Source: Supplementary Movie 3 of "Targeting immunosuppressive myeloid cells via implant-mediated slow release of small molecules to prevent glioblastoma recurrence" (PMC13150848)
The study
The authors make a biodegradable cyclodextrin wafer that can carry small immune-modulating drugs, place it where a brain tumour has been surgically removed, and test its effects on tumour-associated myeloid cells.

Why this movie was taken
It is part of the intravital imaging of implanted wafers in living mice through a cranial window, using a confocal microscope. The mouse is a MerTK-GFP reporter, imaged three days after resection of a CT-2A glioma and wafer implantation. Three panels show the same field: left, wafer material labelled with AF647 (red); middle, MerTK-GFP (green), which marks macrophages; right, the merge, where overlap looks yellow. The caption calls it a thirty-minute movie; the printed clock (h:min) runs from 00:00 to 00:18 in the usable frames. Scale bar 50 µm. Whether this wafer carried drugs is not stated for the movie.

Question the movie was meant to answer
How are wafer material and MerTK-GFP cells distributed relative to each other in the living brain, and what, if anything, changes over the recording?

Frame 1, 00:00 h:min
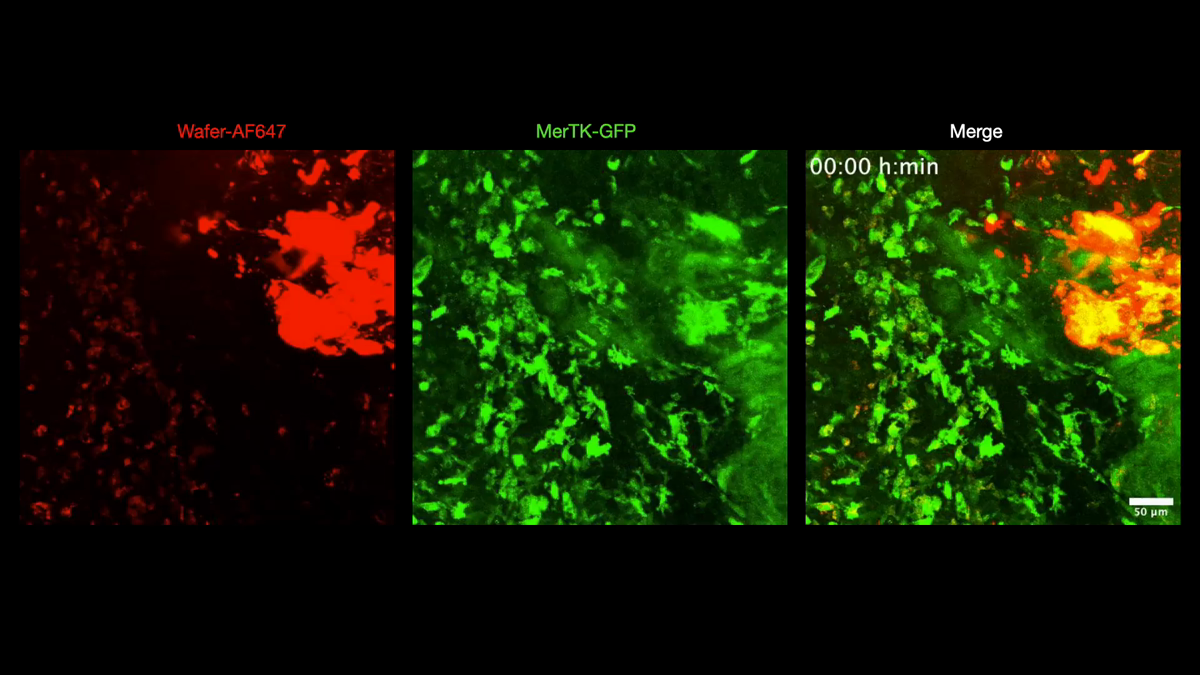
Three days after tumour removal, macrophages crowd the tissue around the implanted wafer, and most scattered wafer material already lies on them. MerTK is a receptor tyrosine kinase that, through bridging proteins such as Gas6 and Protein S, helps phagocytes engulf dying cells. A resection wound supplies plenty of such debris. In a mouse glioma, intravenous cyclodextrin nanoparticles labelled about 26% of monocyte-derived cells but only 5% of microglia (PMC9922247). Microglia can also express MerTK, so the reporter alone cannot separate resident cells from recruited ones.

The MerTK-GFP cells are mostly compact or irregular with short blunt projections, and a few are elongated, as expected of activated phagocytes rather than finely branched resting microglia. The wafer remains a large, intense deposit. Far from it, about 84% of small wafer-labelled spots and rings in the crowd coincide with MerTK-GFP, against about 29% expected by chance, which suggests material in or on these cells. About a third of the bright macrophages show little label, so GFP bleed-through does not explain the overlap in the crowd. Some label has no GFP partner and may be free or in other cells. Overlap on the deposit itself could be infiltrating macrophages, but also bleed-through or autofluorescence.

One frame cannot tell whether macrophages carried the material outward or met fragments that had already spread.

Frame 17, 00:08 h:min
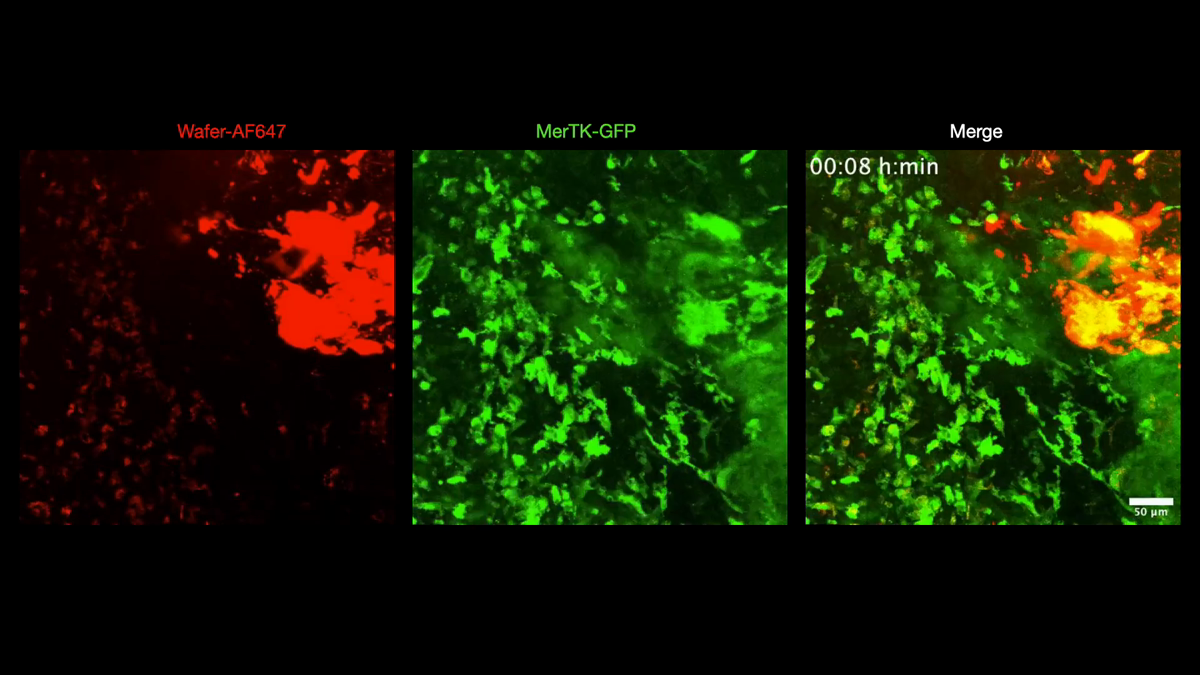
Over these eight minutes the macrophages remodel their edges but mostly stay where they are. A bright cell at the outer side of the crowd draws in its elongated body, briefly keeps a thin tail, and ends as a short, flattened shape, with only about 2 µm of net movement. Its neighbour goes from several blunt prongs to a more compact, two-lobed form. Such change within minutes probably reflects actin-driven protrusion and actomyosin retraction, so these cells are alive and probing their surroundings rather than migrating together. No stream toward or away from the deposit is visible.

The wafer deposit keeps its outline, and most scattered label stays in place. One exception lies in the dark space about 80 µm from the deposit, where a GFP-dim, label-bearing body stretches from about 15 to 25 µm. It may be a dim macrophage or another phagocyte elongating with its cargo. Label-rich macrophages keep their GFP pattern better over eight minutes than label-poor ones, perhaps because loaded cells are more settled. I see no clear new uptake, so most of the distribution was established earlier. The haze around the cells stays about equally bright, so the shape changes are not simply a focus shift.

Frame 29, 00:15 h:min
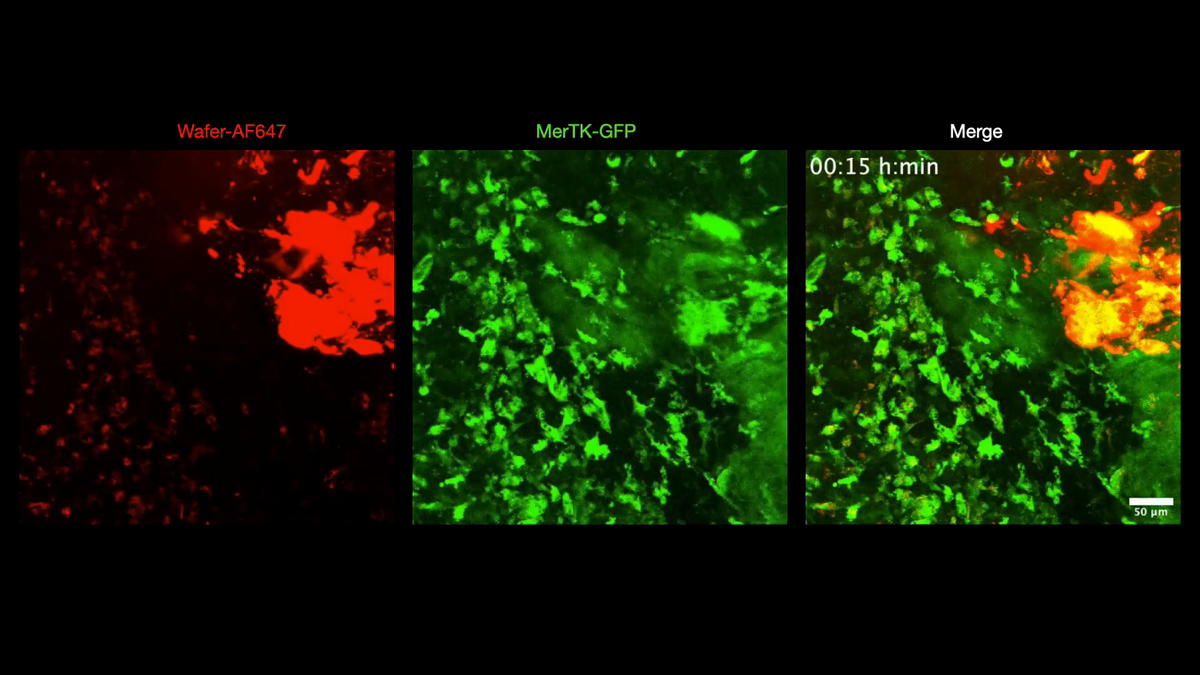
Most macrophages keep reshaping in place, but the outer cell that had flattened by minute 8 now starts to crawl. It rounds up, pushes out a projection by minute 11 and withdraws it, then extends a new process on its outer side. By minute 15 its body has moved about 12 µm, and the process points at a label-bearing macrophage that reaches toward it. Its speed, about 2 µm per minute, fits amoeboid movement by cycles of actin-driven protrusion and actomyosin contraction. In the dense cluster, finger-like extensions merge into a longer, smoother outline, while nearby cells open into a branched form with gaps.

In the lower crowd, a small wafer-rich, GFP-poor body stretches and shifts about 6 µm until it rests against a lobed macrophage. By minute 13 the macrophage holds a finger-like process beside it. This is the clearest new contact between label and a macrophage so far and could be early capture, though a GFP-low cell creeping past would look similar. Its neighbouring fragment does not move.

A granular GFP-positive patch holds its position, and the deposit keeps its outline. Scattered label slowly dims over most of the field while GFP hardly changes, so photobleaching is likelier than clearance.

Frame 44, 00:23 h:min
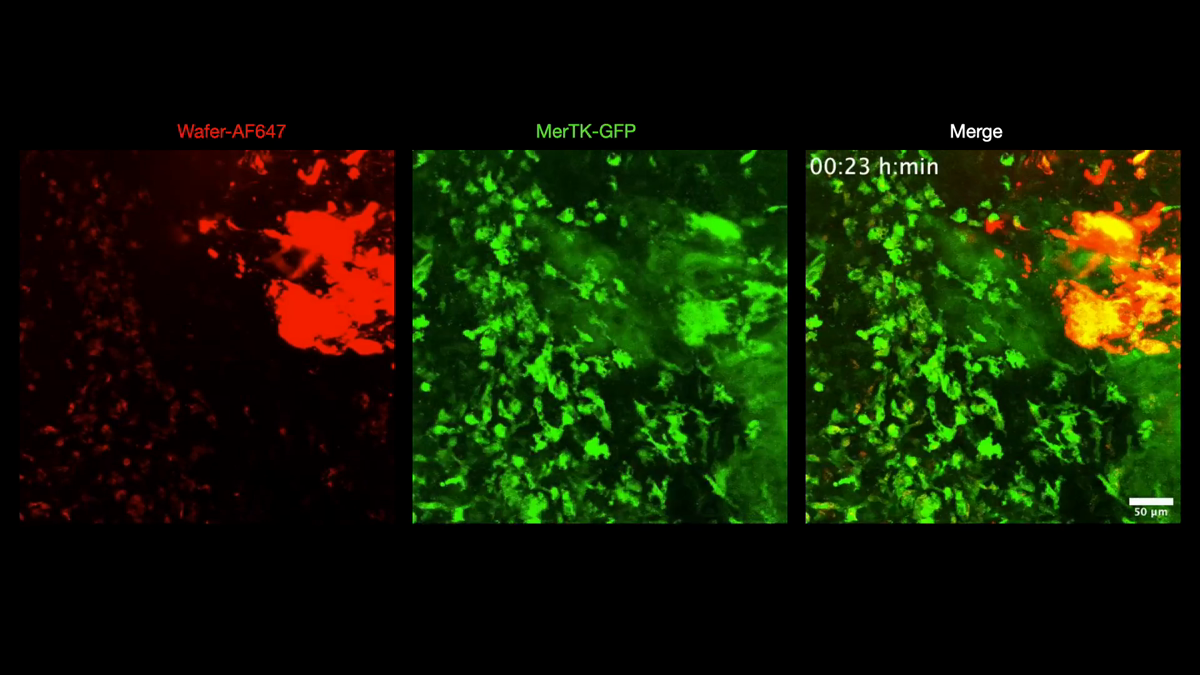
The outer macrophage completes its short journey. It touches the label-bearing macrophage farther out by about minute 18, and by minute 20 the two overlap as one mass and can no longer be separated. This is directed movement of a single cell, probably along a local contact or chemical cue, since its neighbours do not follow.

Elsewhere the macrophages probe within their own territories. In the dense cluster, the long, smooth body becomes a thicker mass with short branches, while thin processes border a rounded dark gap beside it. Below, a macrophage with small dark holes, perhaps vacuoles, extends a thin process with a ring-shaped tip by about minute 16. The tip then stays within a few micrometres of its position to minute 23, so this is one persistent process. Ruffling, macropinocytosis or a phagocytic cup could each produce such a ring, but no wafer label enters it, so uptake is a guess.

The large, compact macrophage and the granular patch stay put. The deposit and most scattered label also hold their places, but the GFP-dim, label-bearing body in the dark space shortens and travels about 14 µm. Wafer material is therefore being moved, probably by a cell, without visible release or new uptake. The fading GFP-positive strand probably reflects focal drift as much as retraction.

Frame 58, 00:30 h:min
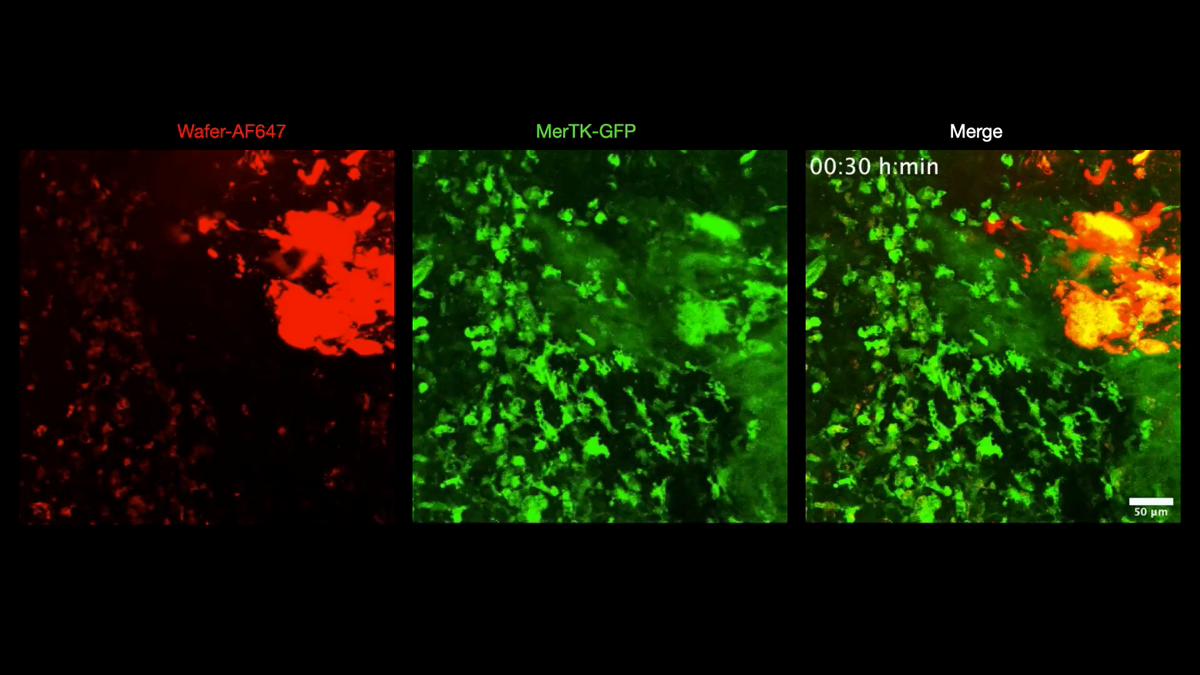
The macrophages continue to change shape locally, and at least one now moves with its wafer cargo. At the outer edge, a label-bearing macrophage crawls about 12 µm inward by minute 30, and its wafer label moves with it. Macrophages can therefore carry material, at least over a cell length within minutes.

On the side of the cluster facing the wafer, an open, branched network draws out into slender diagonal bodies by minute 30. One member goes from a broad wedge to a narrow spindle, probably through actin-driven extension and rear contraction. The dense cluster thickens a bent arm along the dark gap. The arched process of the hole-bearing macrophage hardly lengthens but widens into a column with a row of holes, consistent with vacuoles or folded ruffles. These holes contain no clear wafer label, so they are not evidence of uptake.

The large compact macrophage and wafer deposit hold their positions. Scattered label goes on dimming slightly. In the last printed image the separate wafer panel has already returned to its starting picture, so the crisp label there says nothing about minute 30. Across thirty minutes, most label and most cells keep their places, while a few cells move or carry material. Most label-bearing macrophages probably acquired it earlier.

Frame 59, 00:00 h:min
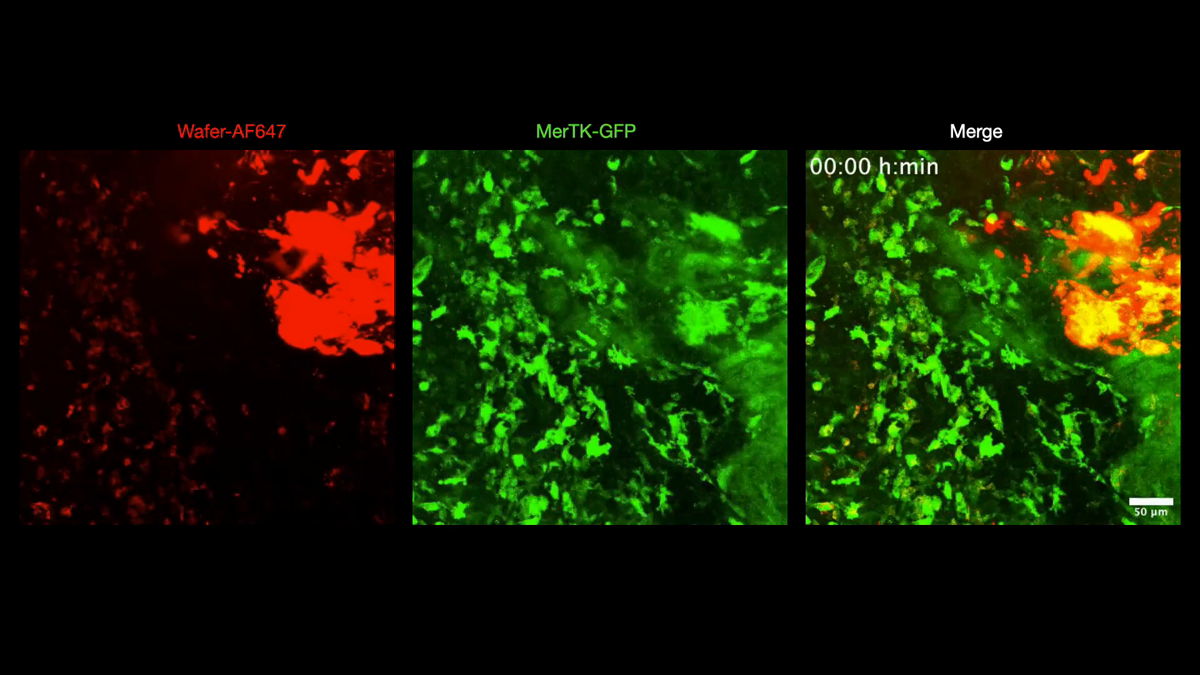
The clock has returned to 00:00, so the recording has restarted, and the apparent jump is not the macrophages reversing their movements. Set side by side, the two ends show the net result of thirty minutes: many macrophages changed shape, but the population kept its layout. The pronged cell and its lower neighbour became flatter, stacked bodies, and the dense cluster gained its bent arm. The hole-bearing column rose out of a diagonal chain of blunt cells into the space beside it. The bright elongated cell at the outer side has left its place and lies against the label-bearing macrophage farther out. The large compact macrophage, a rod-shaped cell in the hazy tissue and the granular patch are nearly where they began.

A slender diagonal body facing the wafer was already present at the start, so I would now read its late narrowing as reversible shape cycling rather than lasting polarisation.

The deposit keeps its outline. Nearly four in five label spots in the crowd have a counterpart within about 6 µm at the other end, far more than chance, although individual labelled cells have moved. This supports uptake mainly before imaging. Label is also dimmer at the end, even at the deposit's fringe, which suggests photobleaching more than clearance.

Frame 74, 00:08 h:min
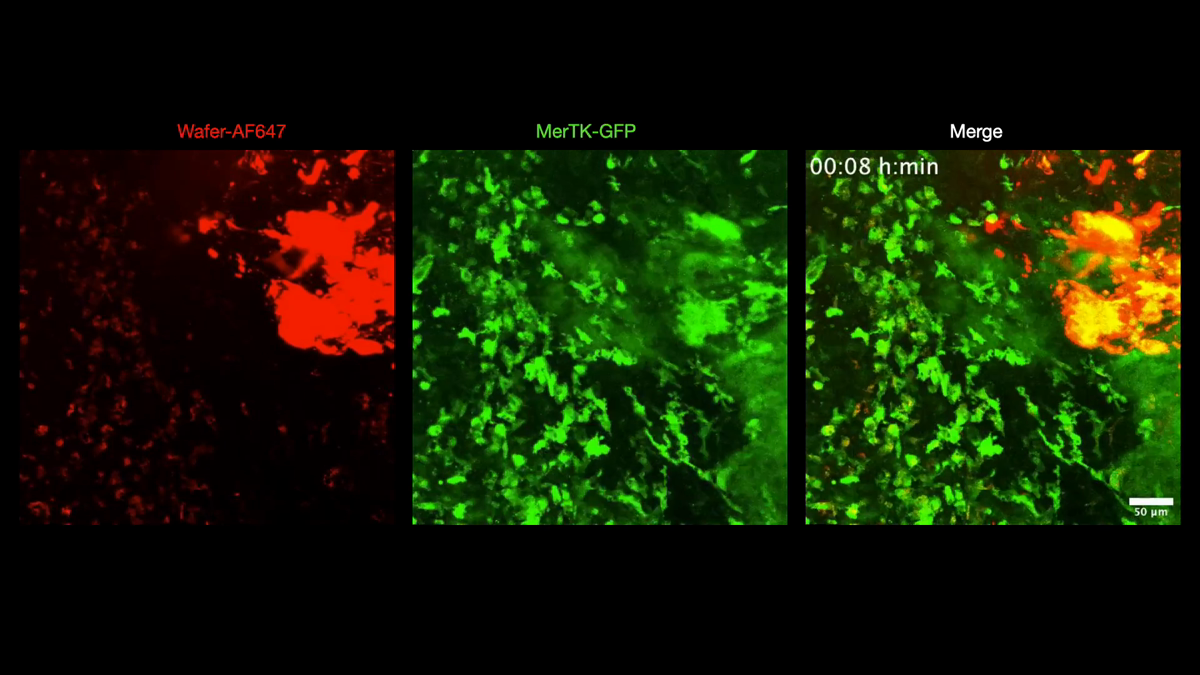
This is a replay of the first eight minutes, so it shows the same cells again rather than new behaviour. The macrophages again reshape in place. The outer cell draws out a tail by about minute 3, then retracts it and ends flattened, while its pronged neighbour becomes two-lobed. In the lower crowd, an elongated macrophage pulls away from a small GFP-positive dot by minute 3, and by minute 8 its body lies closer to the dot again. The dot could be a tip on a tether too thin to see, a shed fragment or a separate object.

Rounded, label-bearing macrophages largely hold position, as do nearby wafer spots with little GFP. Those spots persist although active macrophages lie close by, so proximity does not lead to visible uptake within these minutes. They may sit at another depth, or already be inside GFP-low cells. The deposit is unchanged, which leaves earlier acquisition the most likely explanation for the label in macrophages.

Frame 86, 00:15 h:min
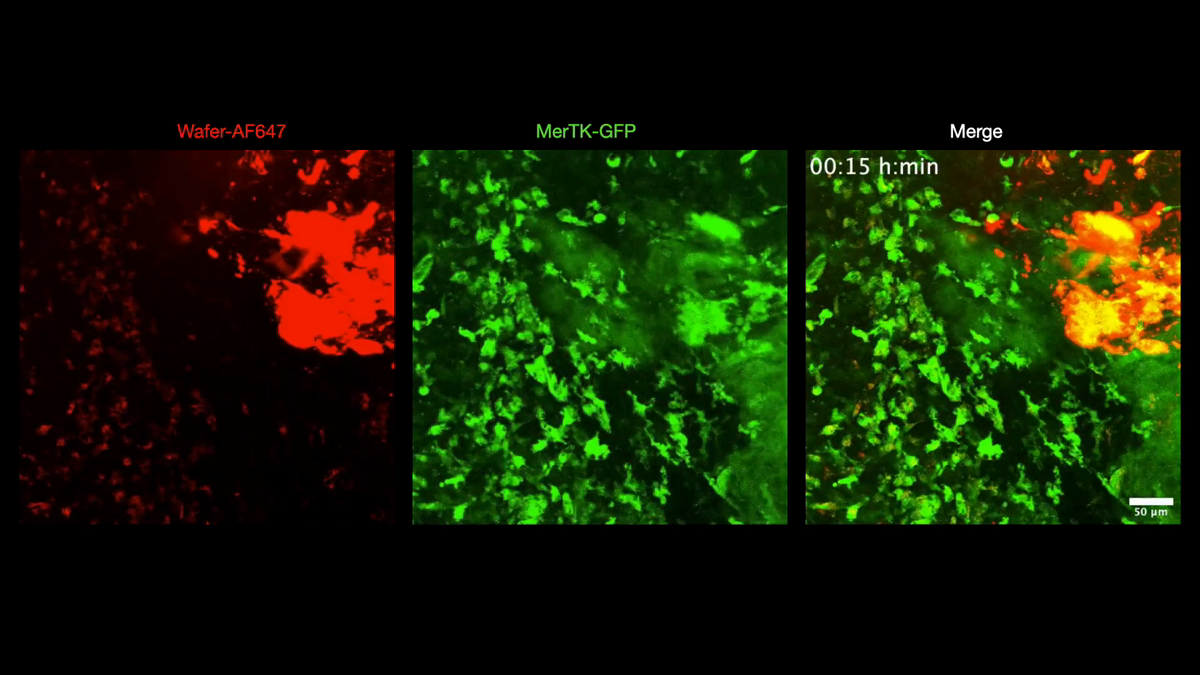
This is a replay of minutes 8 to 15, so it shows the same macrophages again and is not independent evidence. At the edge of the hazy tissue, a star-shaped macrophage elongates after about minute 10 and reaches a thin process toward its neighbour, nearly touching it by minute 11. The process, now beaded, still spans most of the gap at minute 15, so this is sustained probing or a contact being maintained rather than a brief touch.

Along the border with the dark space, a nearly continuous row of macrophages breaks into separate, compact groups. Below the dense cluster, a curved, branched macrophage gathers into a smoother wedge, probably by retracting its side arms. A hollow, leaf-shaped GFP-positive body at the outer edge holds its place, so sideways tissue drift cannot explain these local changes. In the lower crowd, the elongated macrophage regains contact with its small dot by minute 13, which favours the dot being a tethered part of the cell.

The wafer deposit is unchanged. Apart from the small fragment that comes to rest against a lobed macrophage, no label visibly approaches these cells, so most of this rearrangement looks uncoupled from uptake on this timescale.

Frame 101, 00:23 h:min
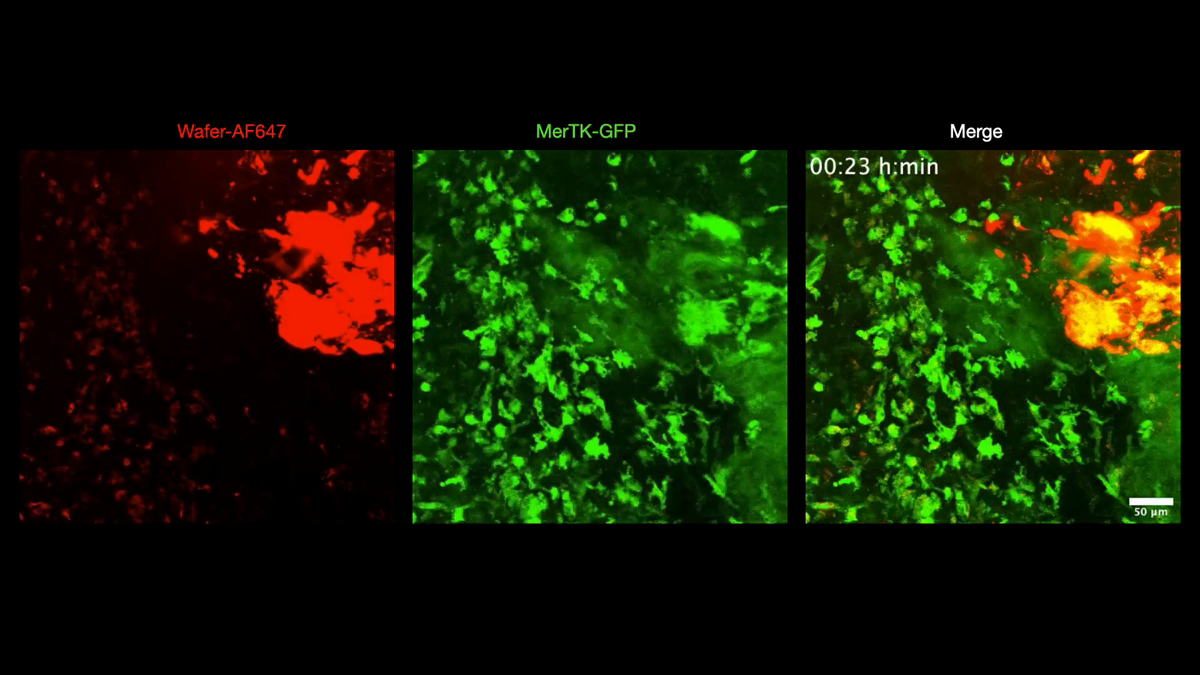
This is a replay of minutes 15 to 23, so it adds detail but no independent evidence. The macrophages keep probing locally. Near the outer side of the dense cluster, a macrophage with a bulb-tipped arm first appears joined to the cell beneath it. By minute 23 the lower body is more compact and the arm more arched, probably two neighbours loosening contact rather than one cell dividing.

Thin GFP-positive processes border the rounded gap by minute 16 and are still there at minute 23. Their persistence suggests they rest against something unlabelled, perhaps a vessel or debris, though no marker tests that. The hole-bearing macrophage already has a beaded process with a ring-shaped tip by minute 16.

The elongated macrophage beside the small dot stays bright and in place to minute 23, now touching the dot. At the lower outer side, a rounded, label-bearing macrophage draws out into a spindle, and the centre of its wafer label shifts about 6 µm with it. The label is therefore carried as the cell changes shape, as expected of internal cargo, although no label visibly passes from one cell to another. The wafer deposit is unchanged.

